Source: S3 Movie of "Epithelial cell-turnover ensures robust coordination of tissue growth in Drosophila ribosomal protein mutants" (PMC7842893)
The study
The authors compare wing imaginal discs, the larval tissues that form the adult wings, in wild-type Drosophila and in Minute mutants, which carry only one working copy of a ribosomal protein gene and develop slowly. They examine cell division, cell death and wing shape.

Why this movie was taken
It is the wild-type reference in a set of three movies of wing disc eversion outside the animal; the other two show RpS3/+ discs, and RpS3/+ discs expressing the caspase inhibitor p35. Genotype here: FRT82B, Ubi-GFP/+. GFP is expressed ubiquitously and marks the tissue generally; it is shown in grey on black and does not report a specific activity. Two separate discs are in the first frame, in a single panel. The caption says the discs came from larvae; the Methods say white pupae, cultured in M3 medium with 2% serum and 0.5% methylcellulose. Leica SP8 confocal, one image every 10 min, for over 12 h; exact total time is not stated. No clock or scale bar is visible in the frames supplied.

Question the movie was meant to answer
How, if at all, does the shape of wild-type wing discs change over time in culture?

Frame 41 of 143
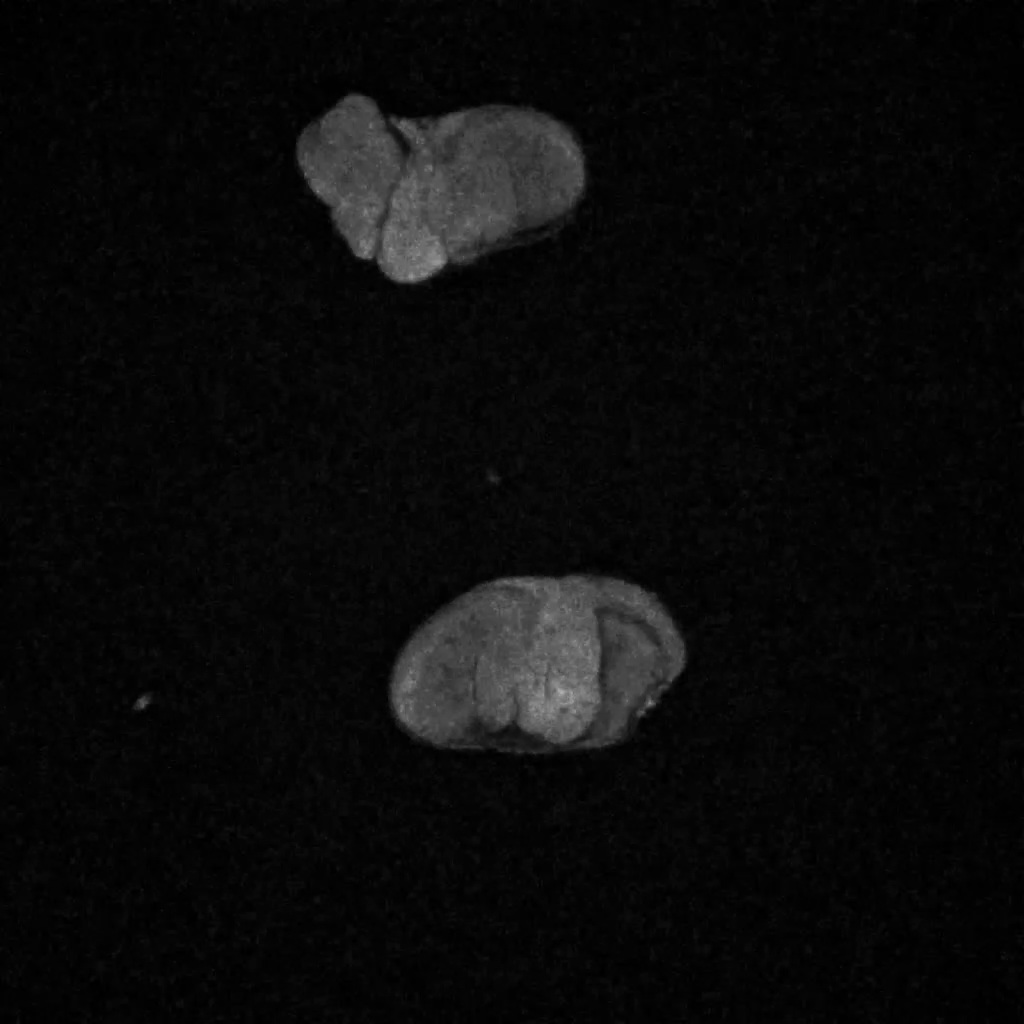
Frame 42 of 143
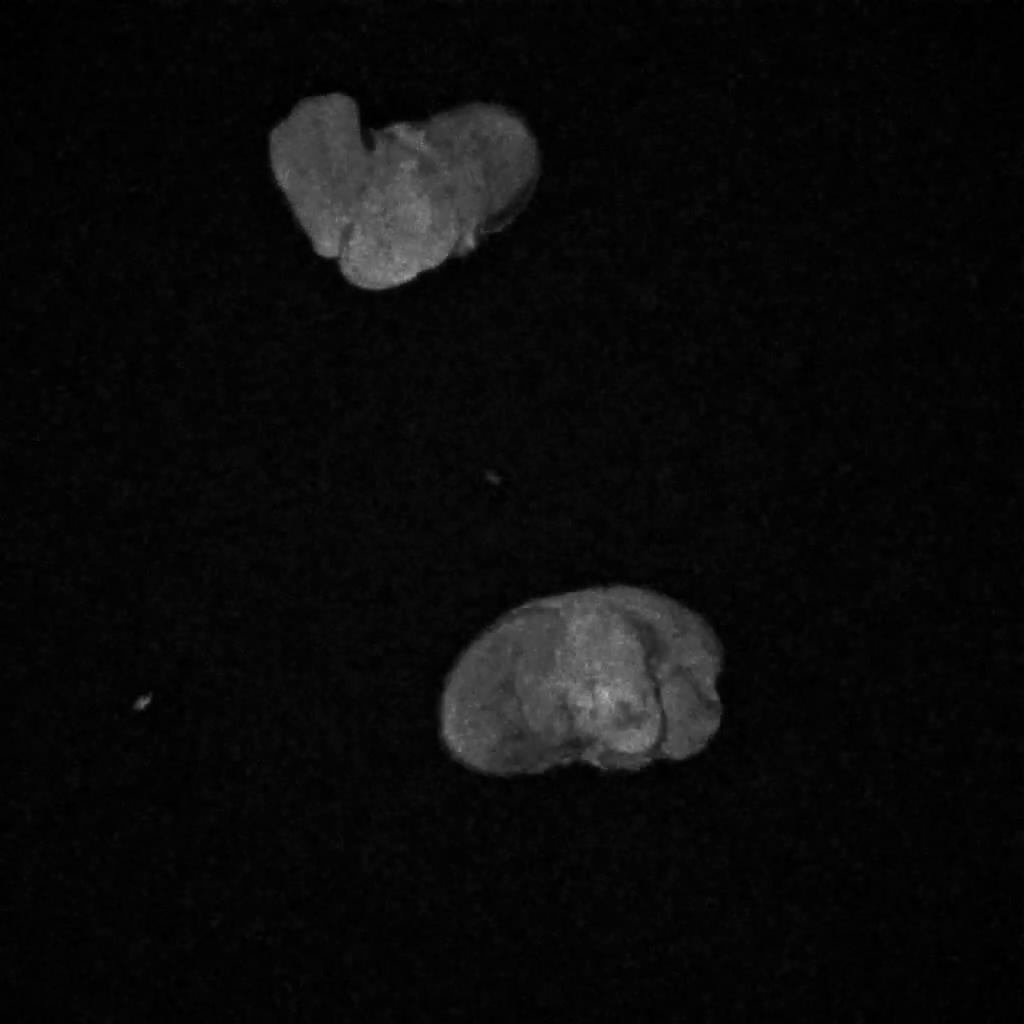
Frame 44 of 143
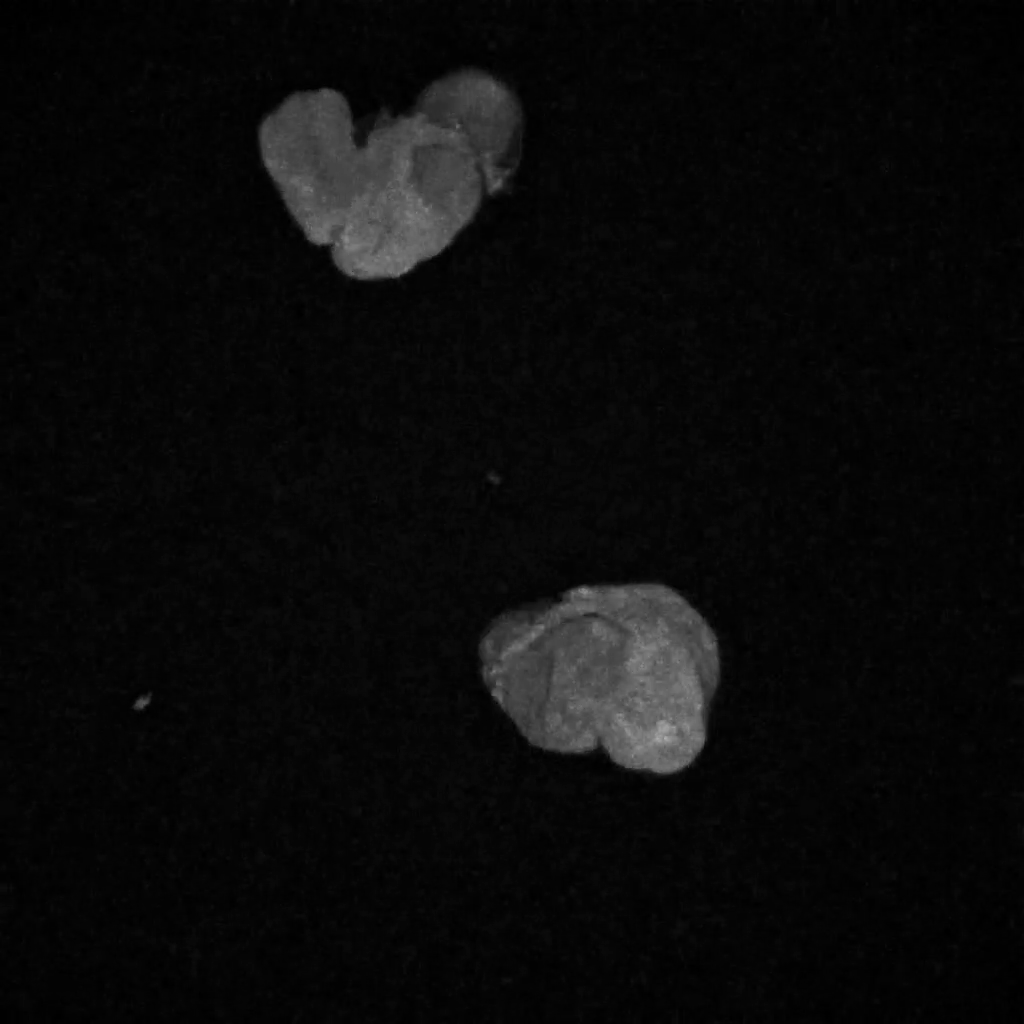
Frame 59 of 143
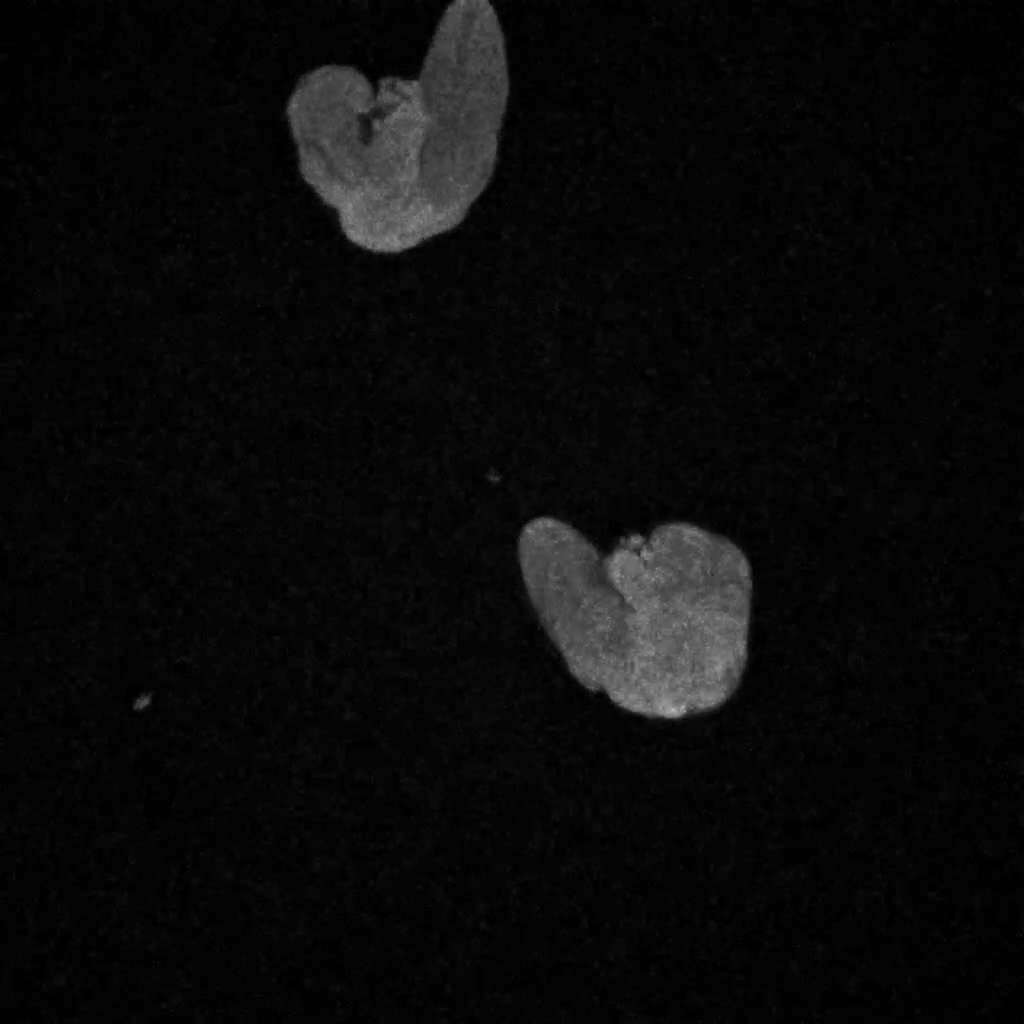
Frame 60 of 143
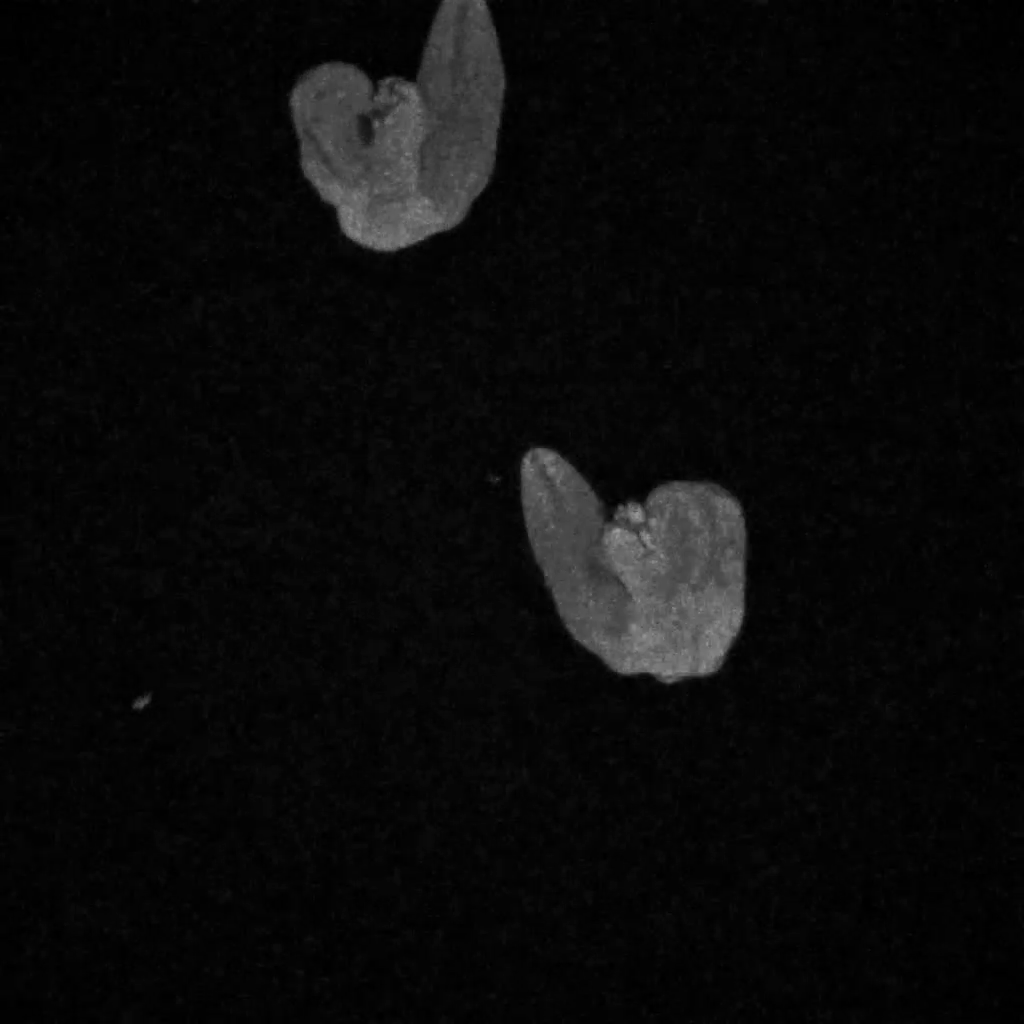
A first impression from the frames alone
The probable peripodial covering peels over the pouch tip as one gathered edge and ends as compact clumps in the wing-notum cleft. Seen: a smooth outer layer beside the hinge becomes ragged at frame 42. A beaded bright band lies partway along the pouch at 44-45 with a dim cap beyond it. The ragged material is at the upper blade's tip at 49, on its inner side at 53, and both discs carry rounded clumps in the equivalent cleft by 59-61. Known: the peripodial layer contracts, opens and retracts during eversion. Inference: the sheet comes off like a hood, distally around the tip, and stays attached at the notum-facing side instead of dispersing. The route and common end point in two discs are more specific than the background predicts.

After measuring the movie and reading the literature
Wing disc sheds its covering like a hood
As cultured fly wing discs unfold, a thin outer layer, probably the known covering sheet, opens and pulls back off the wing; in the best-followed discs its beaded edge slides past the wing tip and gathers in the crook between wing and thorax tissue.

During metamorphosis the wing disc, a flattened sac, turns out so that its folded inner sheet becomes the wing. To get out, the wing must shed the thin peripodial layer that roofs the sac. The reader proposed that this roof comes off like a hood, past the wing tip, and ends as clumps in the crook between wing and notum.

What cannot be tested comes first. Ubi-GFP marks every cell, the frames have no depth and nothing reports death. The identity of the layer, the force that moves it and the fate of the clump are therefore inferences.

What is seen: an outer layer withdraws clearly in 6 of 8 discs in three movies, with one more partial and one not scorable. In the upper wild-type disc the layer breaks beside the hinge at frames 41-42, and a beaded edge crosses the pouch. Its ragged end travels about 170 pixels by frame 49 while the blade top moves about 50, then appears on the inner face and in the cleft. In the lower disc the edge and the later clumps are visible but not the passage between them. Clumps become indistinct after about frame 75.

RpS3/+ discs show withdrawal in 3 of 3, and in two the edge was followed to the crook, although both discs roll over during release. Bright specks lie mostly at the outer rim at frames 5-30 (80-90%, against 17-19% of area), but this falls to 39-47% by frames 35-48, before release, so it supports an outer-layer origin only weakly. In p35 discs the tip route was seen in 0 of 3; in one, a covering sheet splits with two borders and packs into a clump.

The complete hood-like path thus rests on 3 of 8 discs, or 3 of 5 without p35. A moving fold or debris alone fits less well than a free edge joined to a sheet, but neither is excluded without markers. The shared end point may simply reflect where the sheet remains attached.

The source paper does not discuss this; S2 Fig shows similar clumps unlabelled. The nearest paper opened, PMC7718746, already says that the peripodial layer of everted cultured wing discs forms a disorganised clump, and PMC6589077 shows directed withdrawal in leg discs, 94 of 94. What remains is the route in the wing, which earlier papers I could not open may show. The observation is real; the biology is ordinary eversion.

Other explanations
(a) Fold of the disc proper: 6%. For: deep folds move at the same time and most fluorescence is disc proper. Against: a free ragged tassel; in 1 disc (S4 right) the speckled line crosses a disc-proper crease; smooth blade is left behind.
(b) Adherent debris, haemocytes or dying cells swept along, as the sole cause: 6%; likely contributor to the beads. For: free specks outside S4 discs rise from 0-1 (frames 15-55) to 5-6 (frames 57-75), though 3-4 were already present at frames 5-10. Against: a continuous front joined to a visible sheet in S4 and S5.
(c) Basement membrane alone: 2%. Ubi-GFP is expected to be cellular, so matrix alone should be dark; matrix may withdraw as well, as in leg.
(d) Rotation, focus or display artefact: 1-2% for the S3 upper disc, where edge and blade move by different amounts. Rotation cannot be separated from sliding in S4 during the roll at about frames 54-58, where the time stamps are also uneven: 08:41:43 then 08:43:27.
(e) Clump cells dying or surviving: cannot tell; no death reporter, and p35 under nub-Gal4 is not a test.

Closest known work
Nearest: PMC7718746 (opened). Cultured wing discs scored as successfully everted are 'flattened, wing-like' and 'the PE forms a disorganised clump'; holes in the peripodial layer at 7 h. Same tissue, same kind of culture, same end point. Left over: the route past the tip and the position of the clump, not described in the passages read.
PMC6589077 (opened): leg peripodial layer opens at the dorsal tip and retracts dorsal to ventral (94/94), myosin-dependent, cells cohesive and surviving. Same directed withdrawal; different organ. Cites Aldaz 2013 for myosin in wing peripodial opening and removal.
PMC11637009 (opened): wing peripodial membrane ruptures and is removed around 4 h after puparium formation; no route in the passages read.
PMC13728232 (opened): peripodial membrane detaches and degenerates.
PMC5843272 (opened): peripodial dissociation and wing eversion.
PMC5042436 (opened): disc culture; little overlap.
Not opened, not found by my searches: Aldaz 2010 and 2013, Pastor-Pareja 2004, Milner 1977, Golenkina 2021. They may show the same sequence, so absence from print is not claimed.

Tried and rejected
Automatic peak detection also picks up disc texture, so band positions are read by eye with peaks as support. Rim statistic: used only for frames 5-30; it weakens from frame 35 and does not demonstrate the sweep. S5 as a negative control: withdrawal still occurs, with an altered route, so it is not an absence control, and no movie here lacks eversion. Permanent clump: dropped, as clumps are indistinct after about frame 75. Not run: marker, z-stack and death-reporter tests, impossible with these files.

